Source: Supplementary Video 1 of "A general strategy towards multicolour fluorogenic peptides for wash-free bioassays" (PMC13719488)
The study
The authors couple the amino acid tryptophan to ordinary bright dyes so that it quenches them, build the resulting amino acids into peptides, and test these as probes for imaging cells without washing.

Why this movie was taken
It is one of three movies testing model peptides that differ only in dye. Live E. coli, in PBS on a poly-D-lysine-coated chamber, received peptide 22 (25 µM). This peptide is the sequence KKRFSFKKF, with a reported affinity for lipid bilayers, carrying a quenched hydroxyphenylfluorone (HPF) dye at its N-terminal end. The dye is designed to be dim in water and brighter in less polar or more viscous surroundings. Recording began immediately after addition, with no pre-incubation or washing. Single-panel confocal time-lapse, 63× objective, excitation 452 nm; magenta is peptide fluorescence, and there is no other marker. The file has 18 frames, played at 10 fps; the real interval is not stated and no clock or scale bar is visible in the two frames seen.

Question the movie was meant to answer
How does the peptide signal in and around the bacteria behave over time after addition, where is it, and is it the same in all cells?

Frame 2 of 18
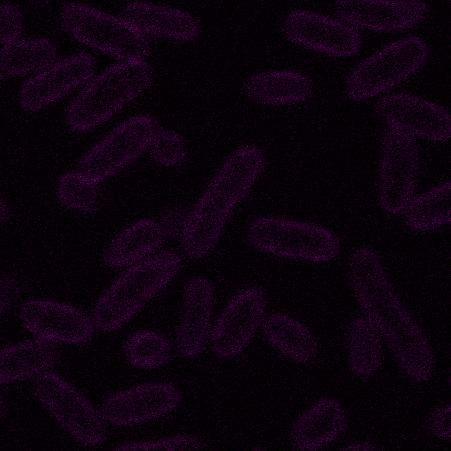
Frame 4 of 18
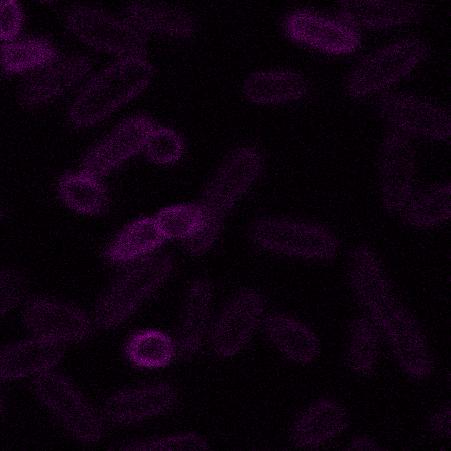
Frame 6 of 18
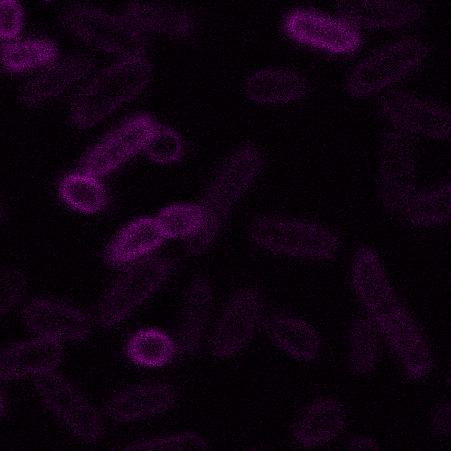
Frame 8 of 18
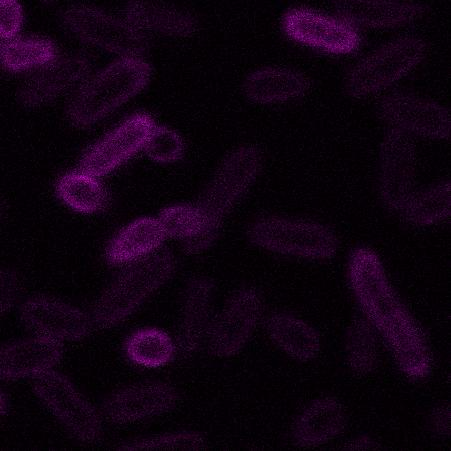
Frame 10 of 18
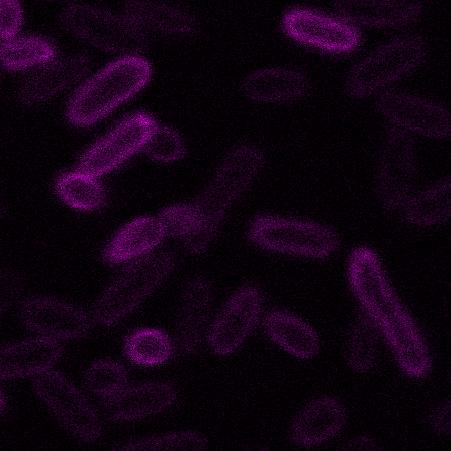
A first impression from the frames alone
Peptide loading is switch-like and staggered cell by cell after an even faint rim. Seen: at frame 2 nearly all cells carry a similar faint rim. Single cells then jump to strong rim labelling at different frames: the near end-on ring at 3, the first flat rod at 4, the large rod at 9, the oval cell at 12. Each then slows, while others stay faint to frame 18. A simple partition of peptide into lipid would predict graded, near-simultaneous rises. Inference: bound peptide may have to breach a lipopolysaccharide barrier, after which uptake reinforces itself. Cell-by-cell attack is known for other cationic antimicrobial peptides, so the novelty is moderate. The unexplained point is what sets the waiting time when first binding looks so even.

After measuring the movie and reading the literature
Peptide brightens bacteria one by one
A membrane-binding peptide coats all the bacteria faintly and evenly, then 19 of 28 traced cells brighten 1.7- to 5-fold at scattered times, a pattern already known for antimicrobial peptides such as human LL-37.

What could not be tested comes first. These files hold no permeability marker, z-stack, known interval or inert-peptide control, so the cause is inferred.

The reader's observation holds. In frame 2, the first labelled frame, 28 traced bacteria carry much the same signal (CV 0.13); by frame 18 the CV is 0.49. Nineteen of the 28 rise 1.7- to 5-fold, at onsets from frame 3 to 18, and nine do not. A strict rule keeps 12 of 24 rods. The named cells start within a frame of the reader's times. 'Staggered' is firm. 'Switch-like' fits some cells (oval N), while others ramp (J, O), and some faint cells creep upward.

Focus does not explain the rises: outer widths barely change and neighbours stay flat. A dip in the faint cells over the early frames is unexplained. Both sister movies, with other dyes, show the same pattern: 24 of 33 and 12 of 26 cells.

Two further features are weaker than they look. Rises beginning at one end exceed the noise limit in 10 of 18 and 7 of 12 rods of the sister movies, but in only 3 of 15 here, one of them touching a bright cell. A later filling of the interior is visible in two rods here, but meets a set rule in only 1 of 11.

The best reading is surface binding followed by breach of the envelope at a cell-specific time. Local starts in the sister movies favour it. That the barrier is the outer membrane is inferred, and self-reinforcing uptake is not shown. A change in dye environment or cell state remains possible. First binding, rod length and neighbours did not predict the waiting time, though small samples would miss a weak link.

The source paper text I read reports only wall staining within minutes; the supplements give selected rim profiles, median cytometry and liposome spectra. The image of Fig. 3b was not available.

The phenomenon is known. For LL-37, PMC5509375 describes a uniform weak coat, local entry, spread, and onsets scattered over 2-50 minutes. PMC6298785 shows bimodal single-cell jumps, and PMC11292251 rim binding before entry. What is left is a new example with a short imaging peptide, and a caution that brightness from this probe mixes cells in different states.

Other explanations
1. Change of receptivity or dye environment (loss of membrane potential, cell death, dequenching without more peptide): not excluded; brightness reports environment as well as amount, though three dyes behave alike. About 15%.
2. Pre-damaged cells: could explain cells bright at frame 2 in the sister movies, less well onsets at frames 8-18. About 5%.
3. Graded lipid partition: cells differ little at frame 2 (CV 0.13) and rise at different times. About 3%; slow creep in faint cells is compatible with a partition component.
4. Light damage from scanning: no unscanned field; similar staggering at 452, 554 and 650 nm argues weakly against. About 4%.
5. Focus or tilt: may contribute to D, E, H, M and the frame 2-4 dip; does not fit rods with stable outer width beside flat neighbours, but no z-stack. About 3%.
Depletion by early loaders (as in PMC6298785): unswitched cells in movie 3 fall to about 0.6 of frame 2; bleaching or focus would do the same. Not decided.

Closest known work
Nearest, PMC5509375 (opened), LL-37 on E. coli: same - weak uniform coat on all cells attributed to lipopolysaccharide, brighter band entering at the septum and spreading over minutes, permeabilisation onsets over 2-50 min, 40% of cells unaffected at 30 min, later cytoplasmic step. Different - LL-37, growing cells, markers used.
PMC6298785 (opened), tagged LL-37: abrupt bimodal jumps spread over about 30 min, size dependent; growing cells.
PMC11774018 (opened): larger cells load earlier; we see no length dependence in 24 rods.
PMC11292251 (opened), rhodamine-R9: rim binding then sudden entry, onset of leakage differing between cells.
PMC6338858 (opened): rhodamine-LL-37 rises on permeabilisation to a plateau. PMC8880245 (opened): defensin, outer- and inner-membrane timing, passages only.
PMC3813965 (localized cecropin A permeabilisation): reference title only; could not be opened.
Left as new: the same behaviour for KKRFSFKKF imaging probes in PBS.

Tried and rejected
Focus via outer widths of 10 rods: does not explain the rises. Frame-2 signal, rod length, frame-2 rim/core contrast (p=0.39) and neighbours as predictors: no relation found. My first claim that rises 'often' start at one end: withdrawn for the main movie after testing (3 of 15). Ratios I had read as polar in I and O fall below the noise limit there (0.11 and 0.18 vs 0.20). General rim-then-fill: withdrawn for the main movie (1 of 11). Rise times of Q, Ss and Z discarded because the frame-2 dip breaks the fit. Waiting-time fit not made: interval unknown, onsets censored.

